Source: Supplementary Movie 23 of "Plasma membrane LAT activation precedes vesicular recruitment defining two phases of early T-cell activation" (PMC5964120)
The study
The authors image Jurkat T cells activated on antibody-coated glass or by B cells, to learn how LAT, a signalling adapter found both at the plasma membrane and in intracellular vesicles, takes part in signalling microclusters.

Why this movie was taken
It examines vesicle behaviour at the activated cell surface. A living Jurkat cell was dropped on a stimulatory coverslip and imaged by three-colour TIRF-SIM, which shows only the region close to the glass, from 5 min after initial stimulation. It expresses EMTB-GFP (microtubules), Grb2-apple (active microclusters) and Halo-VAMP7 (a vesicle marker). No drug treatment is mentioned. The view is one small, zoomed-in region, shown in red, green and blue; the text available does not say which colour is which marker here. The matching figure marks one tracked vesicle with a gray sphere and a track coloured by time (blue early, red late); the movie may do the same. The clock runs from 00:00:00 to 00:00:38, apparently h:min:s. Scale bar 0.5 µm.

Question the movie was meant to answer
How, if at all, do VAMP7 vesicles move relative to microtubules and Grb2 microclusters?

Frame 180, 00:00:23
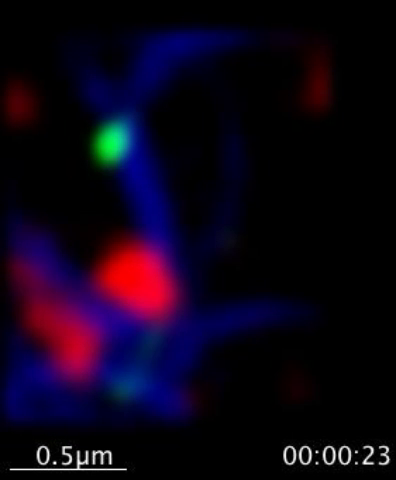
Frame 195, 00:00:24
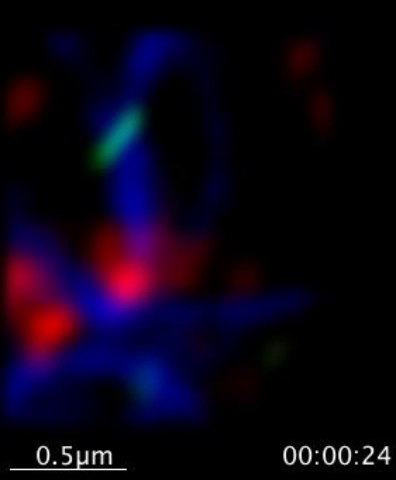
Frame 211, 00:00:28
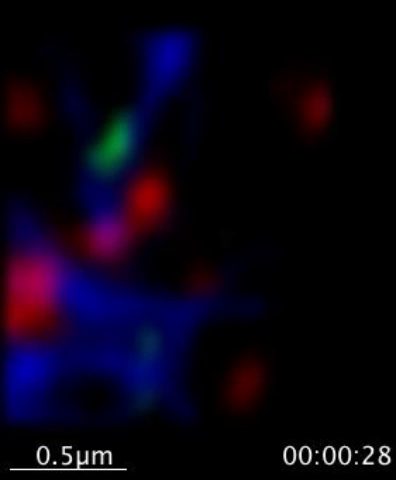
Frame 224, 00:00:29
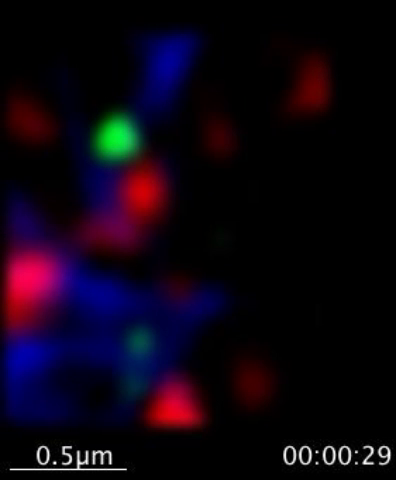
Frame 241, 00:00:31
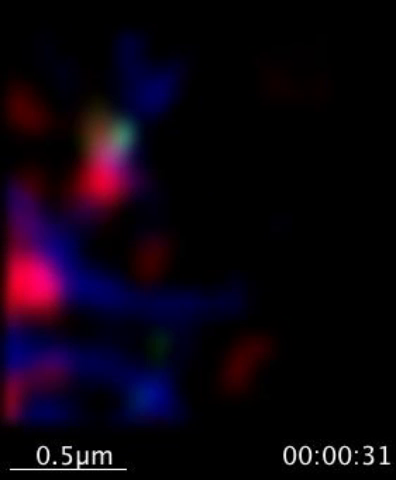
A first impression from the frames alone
The leading body that reaches the microcluster may be a separate VAMP7 vesicle, not an arm of the compartment. Seen: at frame 187 a discrete VAMP7 body lies beside the compartment, roughly 0.3 µm from its core. It is dim at frame 195. VAMP7 then lies progressively closer to the large Grb2 site at frames 203, 211, 220 and 229, and the original core lags behind on a different line. The notes describe an arm growing from the compartment at 27 s, but this satellite was already there at 24 s. Inference: two VAMP7 bodies may converge on the same Grb2 site, one leading and one trailing. The single-compartment track, its bouts and its recoil could then partly reflect the weighted centre switching between two objects. A vesicle budding from the compartment and running ahead is the other reading.

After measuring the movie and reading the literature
One stretching compartment, not clearly two vesicles
In one filmed event, a small bump beside a moving membrane compartment in an activated T cell appears at 24 s but cannot be made out at 26 s, and what later reaches the signalling spot looks more like a new arm of that compartment than a separate vesicle running ahead, although two touching vesicles cannot be excluded.

Two things limit this case first. Membrane continuity and signal conservation, which would settle it, cannot be tested in a processed movie at 1-s intervals, and the overlap test did not prove a bridge. It is one event in one cell.

The question is whether the VAMP7 body that reaches the Grb2 site is a second vesicle, already there at 24 s, or an arm of the tracked compartment. VAMP7 is red and Grb2 green here.

The satellite is real: at frames 181-187 a separate peak lies 287 nm from the core. It is not continuous. Neither of the next two images has a second peak. The second of them, frames 196-202, was missing from the listed stills and shows a compact body with a faint thread. Artificial spots added there were recovered at amplitude 50 at the old site but only at 110 close to the core. The 24-s body, amplitude about 111, had therefore merged, retracted, left the TIRF zone or come very near the core.

At 27-28 s two joined peaks appear, and at 29 s a peak with a trailing shoulder. Both ends advance. The front brightens as the rear dims, but unrelated signals fluctuate as much. Movie 21 holds the same event at coarser pixels: shoulder at 24 s, compact at 26 s, nearly flat bar at 27-28 s, bulb at 29 s. Lobed bodies occur elsewhere, in 5 of 20 images of one Movie 22 body and 3 frames of Movie 19, counted by eye.

I favour one compartment that makes a lobe, rounds up and extends again, at about 60%. Against it, blur from two bodies explains almost all of the valley at 27-29 s, the fit ratio is also high where no satellite peak is seen, and the dark-gap vesicle pairs of Movie 19 are farther apart, about 420 nm. Touching vesicles remain possible at about 25%. What drives the shape change is untested.

One part of the finding holds on either reading. The brightest point jumps about 328 nm from rear to front between 27 and 28 s, and my centroid moves 139 nm while the ends move about 90 and 107 nm. The 31-s recoil coincides with a large signal loss. A single-centre track can thus mix motion with brightness switching; whether the published track does is inferred.

The paper reports spherical-tubular switching, fusion and fission but draws this event as one track and omits 24-28 s; the supplementary passages add no plot of it. It is an ordinary case of known behaviour with a modest tracking caveat.

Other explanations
1) Two vesicles touching or fusing at 25-26 s and separating or stretching again (about 25%). For: small separate VAMP7 spots nearby at 20-22 s, paired vesicles in Movie 19, little valley excess at 27-29 s. Against: no second peak at 25-26 s; no dark gap at 27-29 s, though the dark-gap controls are about 420 nm apart and not matched in distance (at 296 nm, Movie 19 gives ratio 0.65, similar to 0.61 here at 24 s).
2) One discrete satellite persists from 24 to 30 s as the leading body, as the finding proposes (about 5%). Against: 0 of 2 intervening images show it. It would have to hide against the core or leave the TIRF zone.
3) Budding of a vesicle that runs ahead (about 5%). For: a dumbbell at 28 s. Against: an elongated single blob by 30 s, no separated product.
4) SIM reconstruction, motion within an exposure or axial movement makes the lobes (about 5%). Movie 21 renders the same data, so it argues against Movie 23's interpolation but not against reconstruction error.

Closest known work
Nearest opened: PMC5964120, the source (passages). Same: spherical-tubular switching, fusion and fission of VAMP7 vesicles, movement between Grb2 clusters. Left as new: only the sequence of this one event and its effect on the signal centre. PMC9845747 (passages): review; endosomes change shape by fusion and fission, form tubules and move bidirectionally; not VAMP7 at T-cell microclusters. PMC3091875 (passages): fission of tubular endosomes; other cell system and question. PMC9359993 (search opening only): kiss-and-run with sorting endosomes, like rival 1. PMC7916135, PMC6599081, PMC6336795 (search openings only): LAT/VAMP7 traffic or microclusters; two-lobed bodies not mentioned there.

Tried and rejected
A first pass measured green; the figure shows VAMP7 is red, so it was kept only for Grb2 position. Signal conservation: abandoned, references vary as much. Two-spot fit ratio: not decisive, high also at u23, u25 and u26. Mirror-overlap valley test: excess small at u27-28, none at u29, so it came out against a proven bridge. Dark-gap control from Movie 19: no matched pair below 300 nm (the 296-nm case is ambiguous, ratio 0.65). A first field search in Movie 21 gave no output; a smaller one worked. Lobes under nocodazole not scored. Paper's Imaris coordinates are not available, so the effect on the published track is inferred from my own centroid.

